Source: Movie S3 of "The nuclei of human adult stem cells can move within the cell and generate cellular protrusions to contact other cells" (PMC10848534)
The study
The authors culture mesenchymal stem cells from the bone marrow of healthy human donors, switch them to a neural induction medium (serum-free, with retinoic acid and dibutyryl cAMP), and follow the cells and their nuclei by live imaging and by staining of fixed cells.

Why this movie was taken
It follows individual cells with a labelled nucleus in induction medium, so that nucleus and cell outline can be compared over time. Cells were transfected with histone H2B-eGFP, which marks chromatin, so the nucleus is green; untransfected cells have no green nucleus. Single panel: green fluorescence over grey phase contrast. Widefield microscope, 40X objective, one image every 10 min, within the first 70 h after induction medium was added. No clock or scale bar is visible in the frames supplied. A white arrow appears in the first frame; the caption does not explain it.

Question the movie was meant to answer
What do the nucleus and the outline of the cell do over time in induction medium, and is there any relation between them?

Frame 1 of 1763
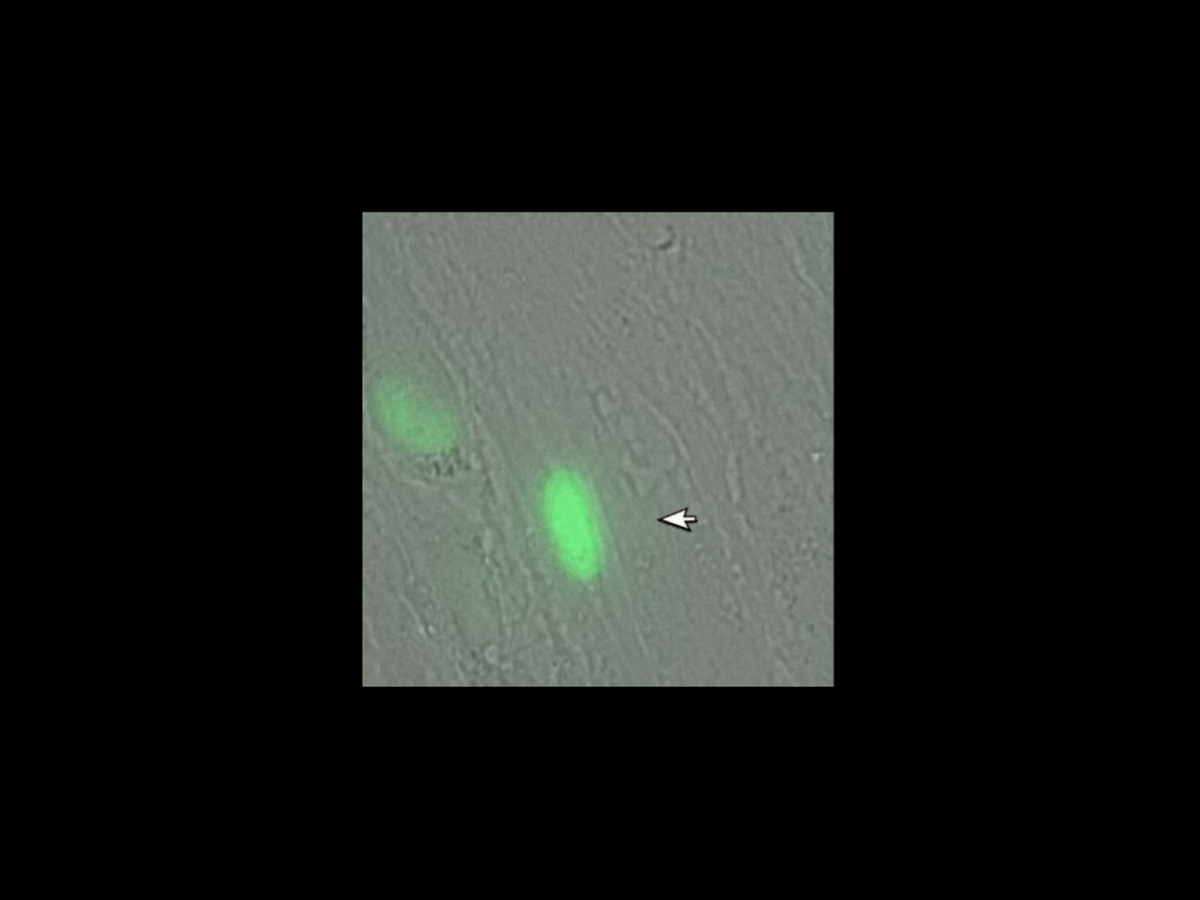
These mesenchymal stem cells from human bone marrow are still flat, spread and closely packed, the usual adherent stromal form. Their low-contrast edges and long fibre-like ridges run roughly parallel, so the cells share a common axis. In such cells, actomyosin stress fibres pull on focal adhesions and also press on the nucleus through LINC complexes, while lamins and chromatin resist; nuclear shape therefore partly reports cytoskeletal tension.

H2B-eGFP marks chromatin in three nuclei, probably at different expression levels: one strong, one moderate and one barely detectable. The strongest is a smooth, narrow ellipse lying along the local cell axis, as expected if the cell's tension stretches it; the arrow probably singles out this cell. Its signal is too saturated to judge chromatin texture. The moderate nucleus is a broader oval with dark granules clustered beside it, probably perinuclear vesicles or lipid droplets. Neither of these two nuclei shows lobes or condensed mitotic chromosomes.

Induction medium removes serum and adds retinoic acid, which acts through nuclear receptors, and dibutyryl cAMP, which activates PKA and in many cells lowers RhoA-driven contractility. The experiment asks whether the cell outline changes, and whether the nucleus changes with it. No rounding or neurite-like process is evident yet.

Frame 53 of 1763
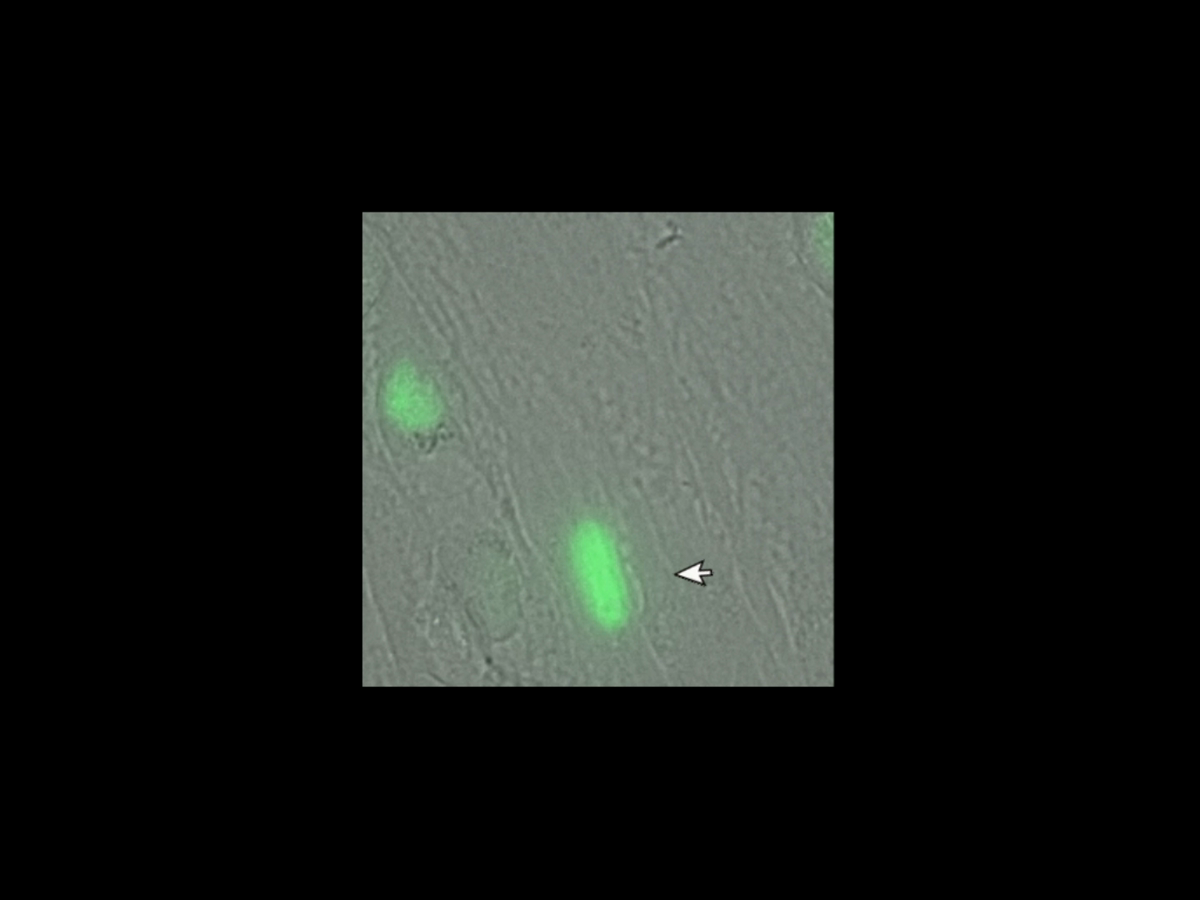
The two brighter nuclei are responding differently, before any clear rounding or neurite-like process appears. The strongest H2B-eGFP nucleus travels about half its length along the cell axis, mostly early in the interval, then slows. It stays a smooth ellipse, so whatever moves it barely deforms it. Its neighbour shifts slightly the opposite way, which rules out stage drift. Actomyosin or microtubule motors probably pull it through LINC complexes, but the cell's ends are too indistinct to separate nuclear movement from whole-cell migration.

The moderate nucleus instead contracts, mainly in the second half, from a broad oval to a smaller, more angular shape tapering at one end, while its H2B-eGFP signal brightens and its perinuclear granules stay beside it. The same chromatin is probably packed into a smaller footprint, as expected if the cell loses spreading tension and its nucleus becomes taller; volume loss, chromatin compaction or refocusing could also contribute. No mitotic chromosomes appear, so this is not evidence of division.

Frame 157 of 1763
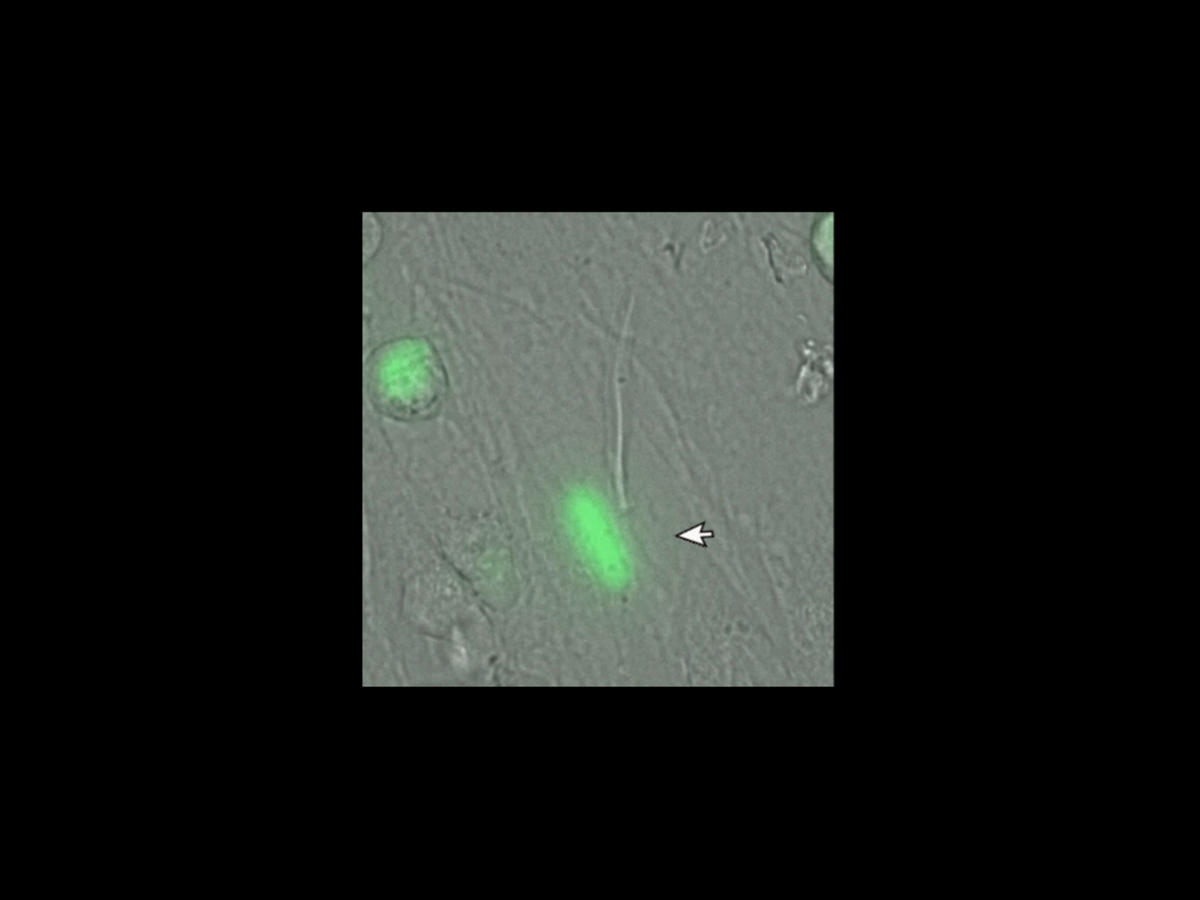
The cell with the moderate H2B-eGFP nucleus now rounds up, which supports the earlier view that its nucleus shrank as spreading tension was lost; the nuclear footprint falls by roughly another 15%. Its border first sharpens into a teardrop around the tapered nucleus, while an unlabelled domed neighbour presses against the side away from the granules and then draws off. It then closes to a near-circle as the nucleus becomes rounder and sits off-centre, with the granules gathered opposite. Adhesions and stress fibres are probably being released, letting cortical tension round the cell. Mitotic rounding is not supported: the chromatin is mottled, but no metaphase plate or separating chromosomes appear.

Other cells begin too, at different times: a labelled cell at the field's edge rounds up, and the weakly labelled cell gathers a first angular outline around its nucleus. The unlabelled dome shows that compaction is not confined to cells with visible H2B-eGFP.

The strongest nucleus stays elongated. It continues along the cell axis, then reverses and moves back past where it began this interval while tilting slightly. That favours active, bidirectional positioning, though whole-cell movement remains possible. A straight refractile strand appears late beside it but changes place between successive images, so it is probably a loose, drifting fibre rather than a neurite.

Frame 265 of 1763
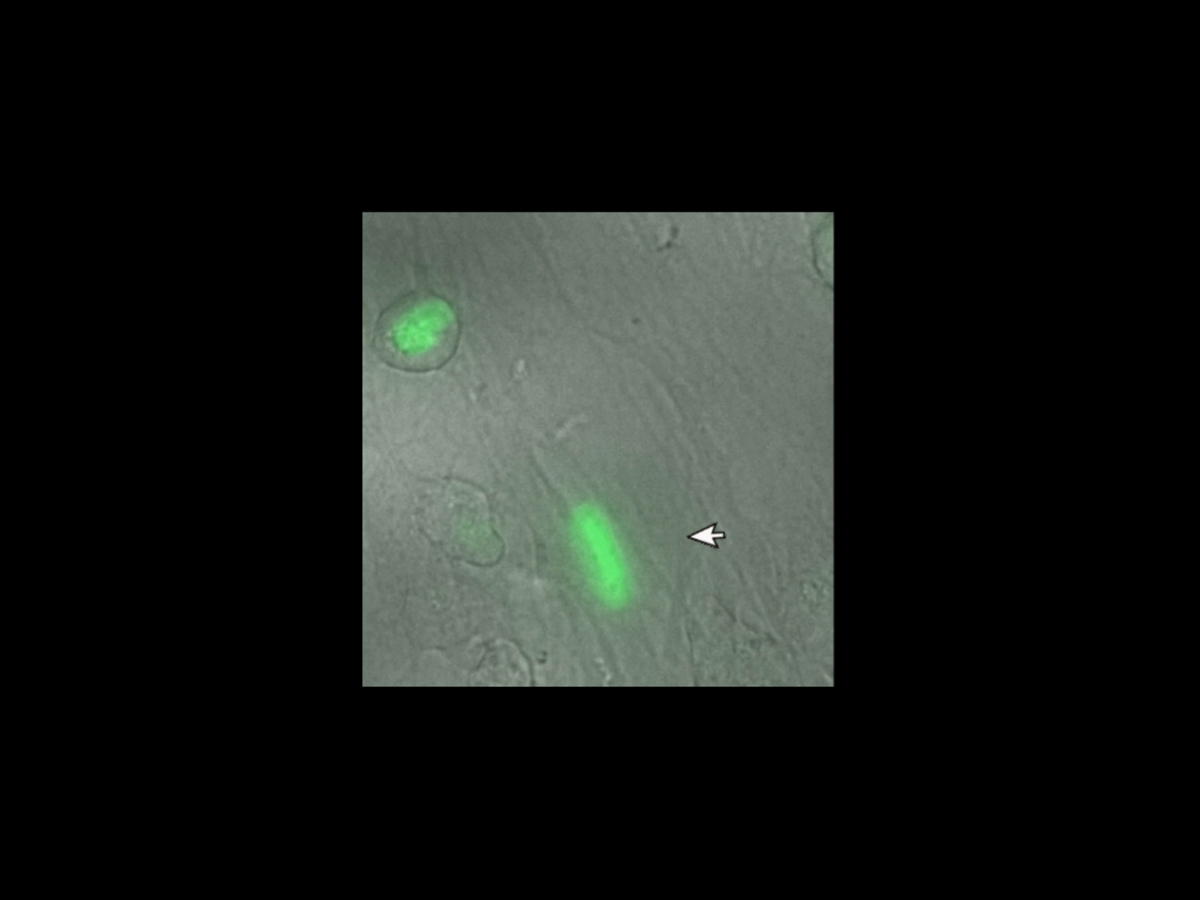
The rounded cell now keeps its near-circular outline while its nucleus goes on changing, so nuclear shape is no longer simply following the cell's border. Its mottled H2B-eGFP signal changes gradually from a rounded mass to a narrower oval with a shallow notch, clearly so in the later part of the interval, and a clearer cytoplasmic rim opens around it. The granules opposite the nucleus become hard to see. With spreading tension gone, local cytoskeletal forces or a softer lamina could reshape the nucleus from inside the round cell, although rotation could also alter its profile. No metaphase plate or chromosome separation appears. The whole cell also shifts position, so it is still mobile.

The weakly labelled cell goes on retracting: the outline it had begun to gather around its nucleus becomes oval, then pear-shaped. The strongest nucleus stays elongated and moves back and forth along the cell axis by about a third of its length. The strand beside it lies at a new angle in each image and then is gone, as a drifting fibre would be, so it is not a neurite. A short, fine edge at the nuclear tip comes and goes and may be a fold of the cell's own border.

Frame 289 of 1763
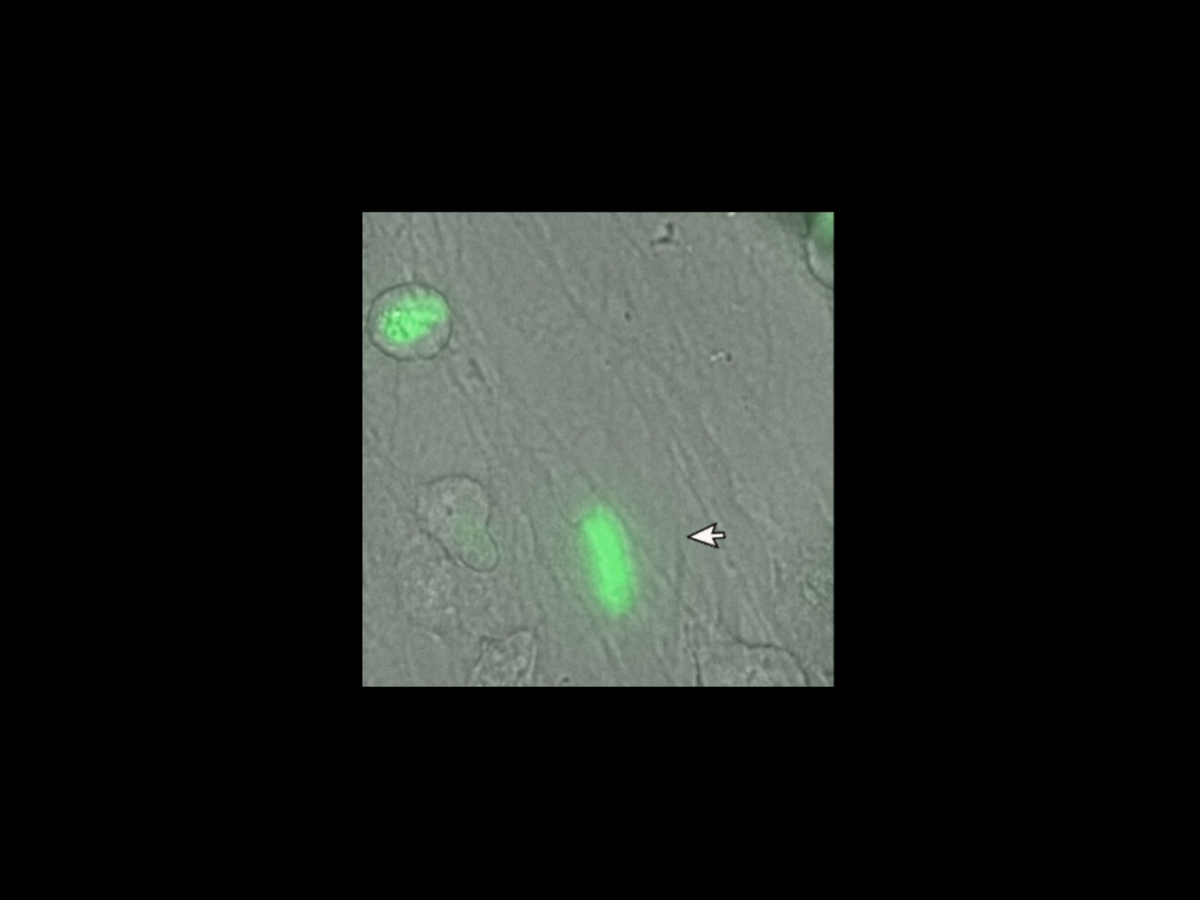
More cells are now giving up their spread form, and not all at once. The weakly labelled cell supports the earlier guess that it was retracting: its ragged margin closes, mostly late, into a sharp two-lobed outline, with a wide granular lobe and a narrow one that holds much of the faint H2B-eGFP signal. The nucleus is thus displaced toward one end, probably as the cortex contracts unevenly while adhesions release. Two neighbours at the field's lower edge also show firmer, curved or angular borders. Neither has H2B-eGFP signal in the part in view, so retraction is probably not an effect of transfection.

In the already round cell, the nucleus flattens slowly on its inner side into an eccentric half-oval, while the outline barely changes. This again suggests forces inside the cell, or nuclear rotation. Dark spots in its chromatin may be nucleoli.

The strongest nucleus stays elongated, shifting and tilting slightly late on, so its cell probably remains under tension. The looped edge at its tip does not persist.

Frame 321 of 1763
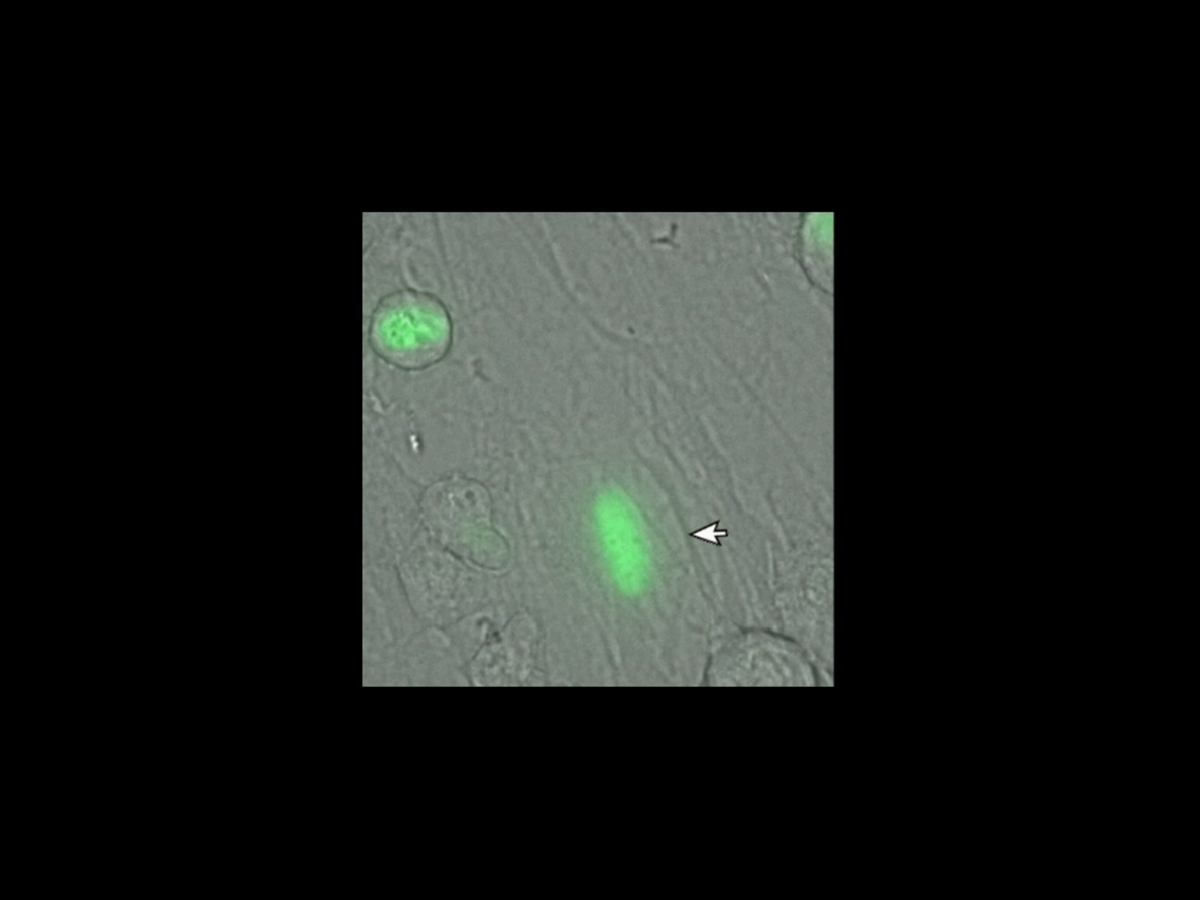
The unlabelled cell at the lower edge goes on rounding: its visible border firms and steepens into a dome, most clearly late. It still shows no H2B-eGFP signal, which strengthens the view that retraction is not caused by transfection.

In the round cell, the nucleus keeps its half-oval form for most of the interval, then turns by about 25° near the end until it lies as a band across the middle, with clear cytoplasm on both sides. Its area stays the same and its dark spots move with it under a circular border. That favours rotation of an elongated nucleus over true reshaping, probably driven by microtubule motors or cytoplasmic flow.

The weakly labelled cell keeps its two lobes, so its uneven contraction has stalled; only its nucleus-bearing lobe swings outward and broadens a little.

The strongest nucleus stays elongated at a steady width and drifts back along the cell axis by about a sixth of its length. Faint dark spots, perhaps nucleoli, now show in its less saturated signal. Its cell shows no rounding yet and probably still holds the nucleus under axial tension.

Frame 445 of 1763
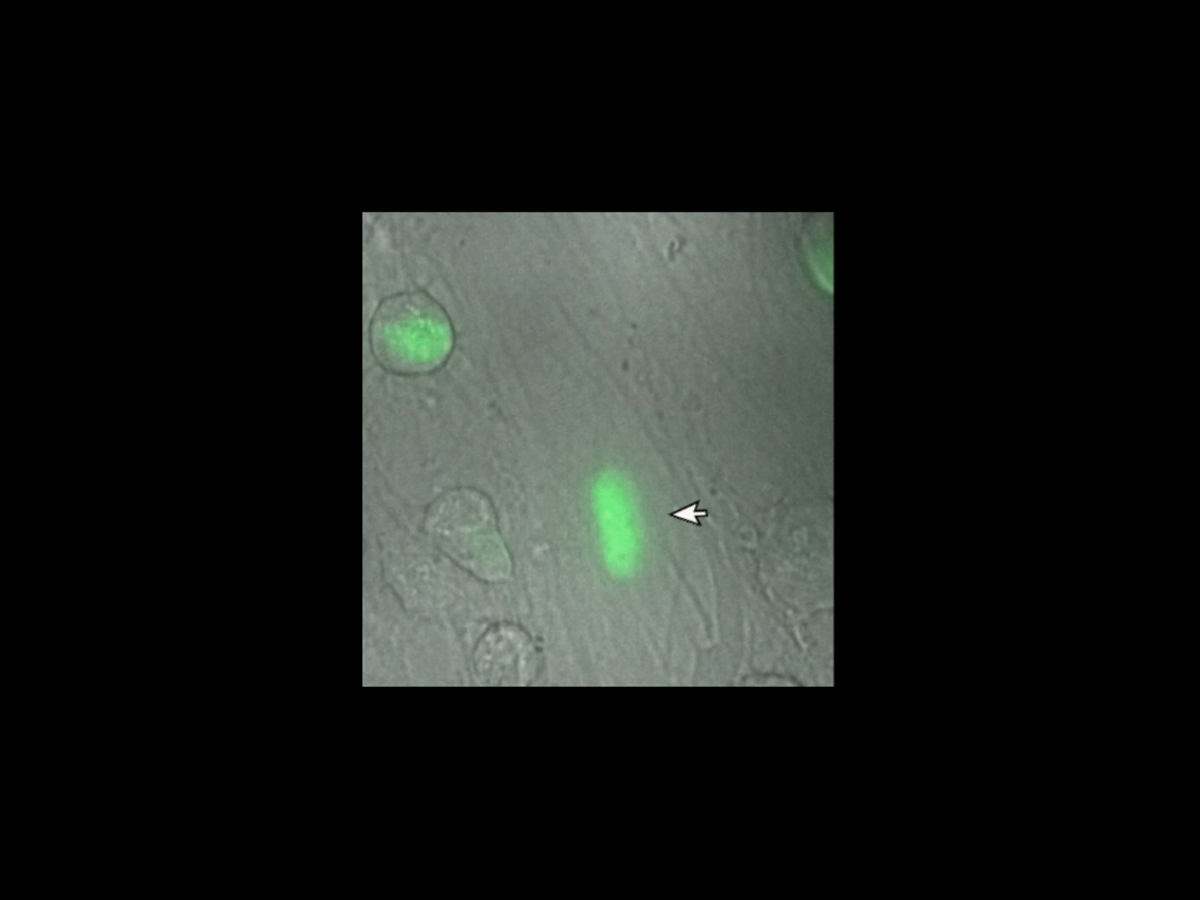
The retracting cells move closer to compact forms, while the cell with the strongest H2B-eGFP nucleus stays out of step. The unlabelled cell beside the lower edge turns from an angular outline to an oval and then a near-circle, completing the change by mid-interval. The weakly labelled cell, stalled earlier, resumes: the cleft between its lobes smooths out and it becomes a pear with the nucleus in the narrow end, probably as cortical tension spreads more evenly while one adhesion still holds.

In the round cell, the nuclear band keeps turning early on. Its long axis swings through about another 60° at nearly constant area, so rotation explains this part better than reshaping. Its profile then becomes rounder, a dome, a broad wedge and finally an eccentric mass, with refractile granules emerging beside it under a border that stays circular. Further rotation in depth or cytoskeletal pushing on a pliable nucleus could give these later profiles.

The strongest nucleus remains a smooth ellipse of nearly steady length, drifting and tilting slightly, so its cell probably still carries axial tension. Its footprint is nevertheless about a fifth smaller than at the start, mainly through narrowing; slow loss of spreading could do this before any rounding shows, though a dimming reporter could add to it. Long strands beside it appear and vanish, giving no evidence of lasting neurites.

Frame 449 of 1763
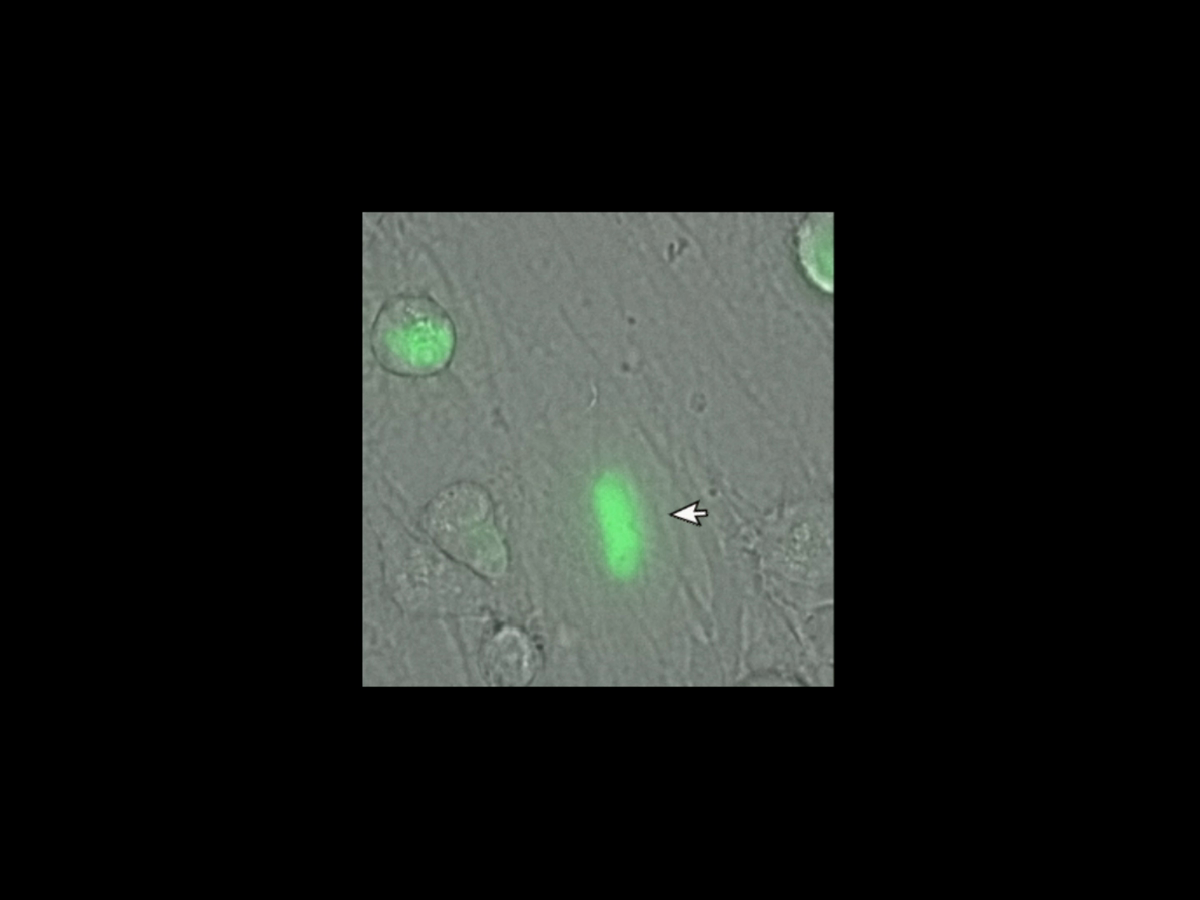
The cells hold their established states over this short interval. The strongest H2B-eGFP nucleus keeps its length, tilt and position, so its cell probably still carries tension along its axis. The round cell keeps its near-circular border and off-centre nucleus. Ring-like texture in its chromatin is easier to see, but the background and many cell edges change contrast together, so a shift in focus or illumination is likelier than chromatin remodelling. The same caution applies to the brighter rim of the labelled cell at the field's edge and to the narrower-looking unlabelled round cell below.

The weakly labelled cell again shows a shallow cleft between its granular and nucleus-bearing lobes. Its earlier smoothing into a pear was therefore probably incomplete or reversible, although focus could also reveal the cleft. A short, curved refractile strand appears beyond the strongest nucleus's tip; with no visible attachment, it is not evidence of a neurite.

